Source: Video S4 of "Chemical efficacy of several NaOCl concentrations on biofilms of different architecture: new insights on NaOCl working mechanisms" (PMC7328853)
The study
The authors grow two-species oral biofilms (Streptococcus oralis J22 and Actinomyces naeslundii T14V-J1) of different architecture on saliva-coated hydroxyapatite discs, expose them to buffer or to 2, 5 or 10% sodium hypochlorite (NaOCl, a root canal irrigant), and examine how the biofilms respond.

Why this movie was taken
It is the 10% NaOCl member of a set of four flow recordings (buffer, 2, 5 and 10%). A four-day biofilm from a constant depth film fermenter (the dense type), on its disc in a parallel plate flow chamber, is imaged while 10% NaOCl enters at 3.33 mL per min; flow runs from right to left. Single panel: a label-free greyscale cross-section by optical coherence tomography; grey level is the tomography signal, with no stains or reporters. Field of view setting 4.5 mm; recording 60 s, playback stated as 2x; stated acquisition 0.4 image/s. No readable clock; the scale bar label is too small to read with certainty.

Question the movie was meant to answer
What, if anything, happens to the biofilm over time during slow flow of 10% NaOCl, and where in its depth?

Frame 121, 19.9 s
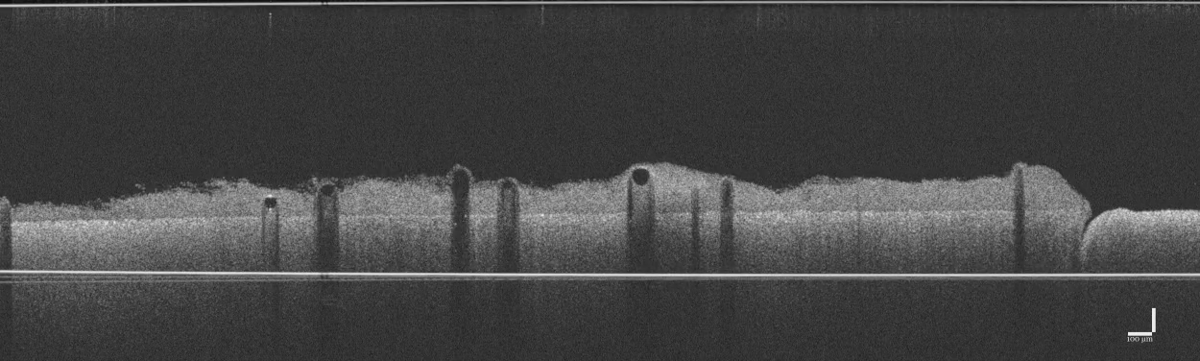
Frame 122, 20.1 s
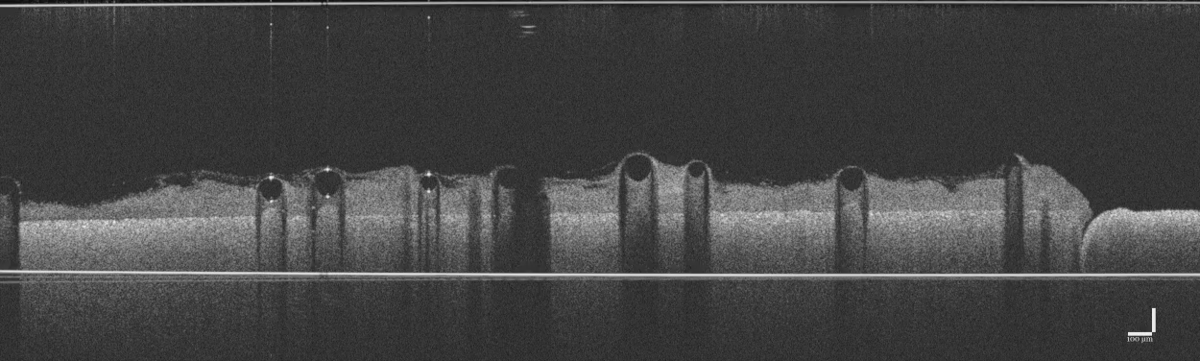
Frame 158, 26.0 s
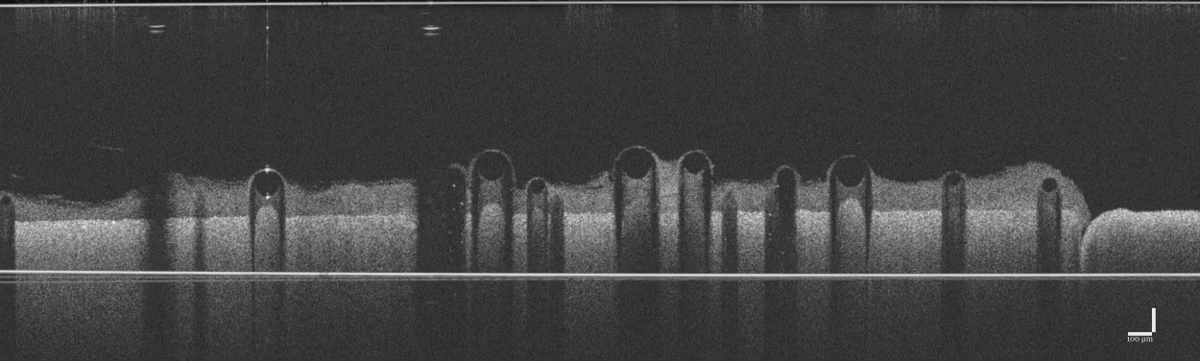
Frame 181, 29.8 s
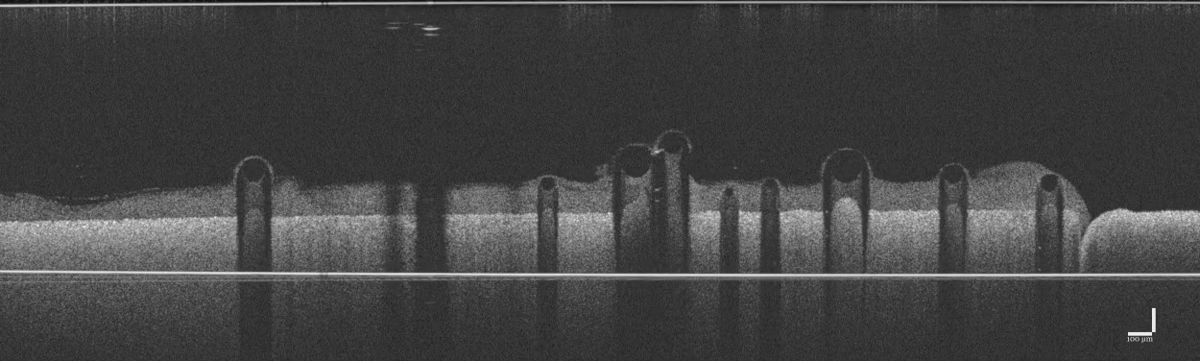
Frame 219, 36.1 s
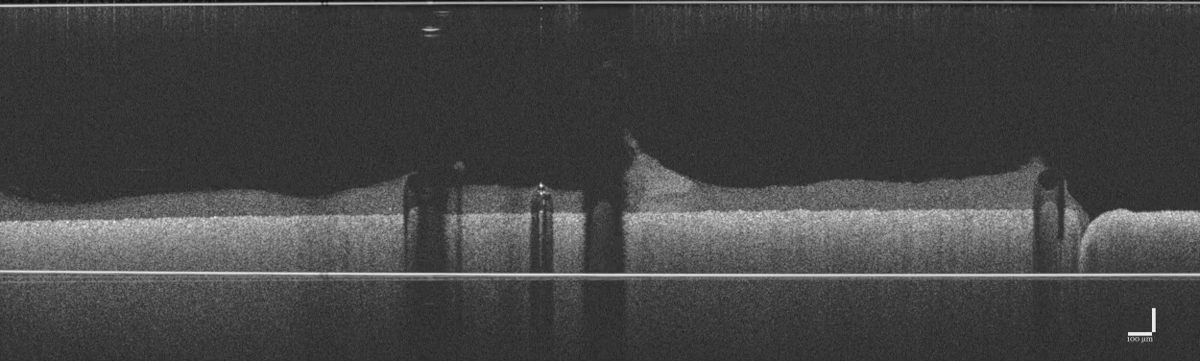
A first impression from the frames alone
Trapped bubbles drift downstream before they leave, suggesting creep well before the visible shear flow. Frames: several bubbles stay at nearly fixed positions, then shift with the flow shortly before they disappear. The bubble just downstream of the mound shifts at about 24-26 s, the farther downstream one at about 27-30 s, and two upstream of the mound between about 30 and 34 s. The earlier notes place obvious creep only after 40 s. Inference: embedded bubbles may act as tracers showing upper matrix already yielding during the gas phase. Bubbles that protrude also feel extra drag and buoyancy, so they may move relative to the tissue.

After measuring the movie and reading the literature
Bleach-softened biofilm surface slides before bubbles appear
Under strong bleach flow, 9 of 11 tracked gas bubbles slid downstream before escaping, and in part of the field a thin skin of biofilm was already creeping downstream before bubbles formed, but whether that creep is what carries the bubbles was not settled.

Untested first: whether creeping tissue carries the bubbles. That needs bubble and tissue speed at the same depth and time; it could be read beside only one bubble, x=850, because upper speckle decorrelates in the gas phase.

The drift itself is real. In 9 of 11 tracked bubbles, the shadow on the disc moves slowly downstream (0.2 to 0.8 px per frame), then faster (0.6 to 1.8) just before loss. In 7 of these 9 both edges move late; at x=540 growth or merging is not excluded. The mound and shoulder bubbles do not fit. The disc stays put, and no track crosses a splice.

The proposed refutation, still speckle beside a drifting bubble, is partly met. Rows 188 and below beside several drifting bubbles move 0 to 0.1 px per frame, while the near flank at x=850 moves 0.4 to 0.5. That flank may be dragged by the bubble. The still base is not universal: beside x=265 late, lower rows moved as well.

A bubble-free test supports earlier creep. In the band 2-6 px under the surface, 6 of 20 usable blocks moved downstream faster than 0.1 px per frame at frames 82-90, and 11 of 17 at 90-98, none upstream; in buffer-like frames 5-50, none did. Known synthetic shear was recovered. But creep is patchy: columns 975-1030 were near zero or slightly upstream at that time, and 6-10 px down, 5 of 16 blocks read upstream. Skimming debris may contribute. A visible surface lump slides at frames 184-190, so visible flow starts before 40 s.

Among other movies, buffer is still. In 5% NaOCl, both blocks tried show upper tissue moving (-0.47 and -1.22 at the fastest, frames 115-130) over a still base. In 2%, two bubbles drift, but neither block shows clear tissue creep. Each concentration has one recording.

My account (inference): a softened skin creeps in places and may carry bubbles slowly; drag and buoyancy on protruding bubbles then pull them loose, as the rising apex at x=265, 730 and 850 suggests. Bubbles are therefore poor tracers of the tissue. Chemical softening was not measured.

The source passages and Figures 2 and 6 report bubble number, size, lifting and removal, not lateral motion. The nearest opened paper, PMC9325035, watched similar biofilm under flowing NaOCl and invoked viscoelastic stretching; bubble tracks and depth-resolved creep are what is added. A new case of a known kind.

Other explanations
(a) Bubbles plough through still tissue by drag and buoyancy. For: rows 188+ beside several drifting bubbles moved 0 to -0.1; the apex rises before release at x=265, 730 and 850; the shoulder bubble hardly moves. Against: surface creep starts before bubbles. Probably the main cause of the last frames; 30% as the whole story of bubble drift.
(b) Bubbles drag their flank. For: at x=850 the near flank moved -0.4 to -0.5 while tissue 25-60 px away was still at row 188 and below, and unmeasurable above. Against: bubble-free creep at frames 82-90. It may coexist; not excluded for the gas phase.
(c) Growth or merging. For: x=540, slow phases with one moving edge. Against: both edges move late in 7 of 9. Under 10% for the late phase.
(d) Stage drift, refraction, splice. For: whole-image jitter near frames 65-77. Against: still disc, still lower tissue, tracks within runs. Under 3%.
(e) Skimming debris read as tissue. The 2-6 px band lies close to the detected surface and debris is visible; not excluded, about 20%.

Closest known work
Nearest opened: PMC9325035 (keyword passages): same kind of CDFF dual-species biofilm, 2% and 5% NaOCl under laminar flow with OCT; reports loss, disruption and bubble counts, and attributes early expansion to viscoelastic stretching under shear. Same: NaOCl, flow, OCT, viscoelastic reading. Differs, and left as new: lateral bubble tracks and depth-resolved surface creep, not found in the passages read.
PMC5460265 (keyword passages): injected air bubble disrupts Pseudomonas biofilm; no gas made within biofilm, no oxidant.
PMC6946800 (abstract only): S. mutans biofilm ripples and fluidises under gas jets; strong mechanical forcing.
PMC8441543 (abstract only): OCT particle tracking of depth-resolved displacement in sheared mucus; same idea, other material.
PMC7372451 (abstract only): bubble growth and release in yield-stress gel; no biofilm or cross-flow.
PMC7328852 (abstract only): 2% NaOCl, static application.

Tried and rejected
The first cross-correlation had broad pedestals and failed its synthetic test; replaced by horizontal band-pass correlation that passed. Windows with bubble shadow edges were discarded: mound bridge at frames 165-180 (disc row also moved), x=745-790 at 170-200, and columns 975-1030 at 123-143 (bubble at 1010; negative at all depths).
Measurements against a simple moving-skin, still-base picture: beside x=265 late, lower rows moved too (-1.19 at 188, -1.70 at 196, about -0.25 at 200-204); beside x=850 late, rows 192-200 moved -0.12 to -0.18; columns 575-605, frames 170-200, read upstream +0.3 to +1.1 at the top rows and columns 880-930 read +0.19 and +1.03 at 133-143 with low correlation; 2% surface rows read +0.31 and +0.55 in one block.
The method does not resolve the fast run-3 flow, so missing upper-layer values mean unmeasured, not still. First S1 and S3 kymograph bands missed the disc, redone in a check. Tracks at 540/556 merged, 775 jumped to 730, and the mound track ended at frame 169.

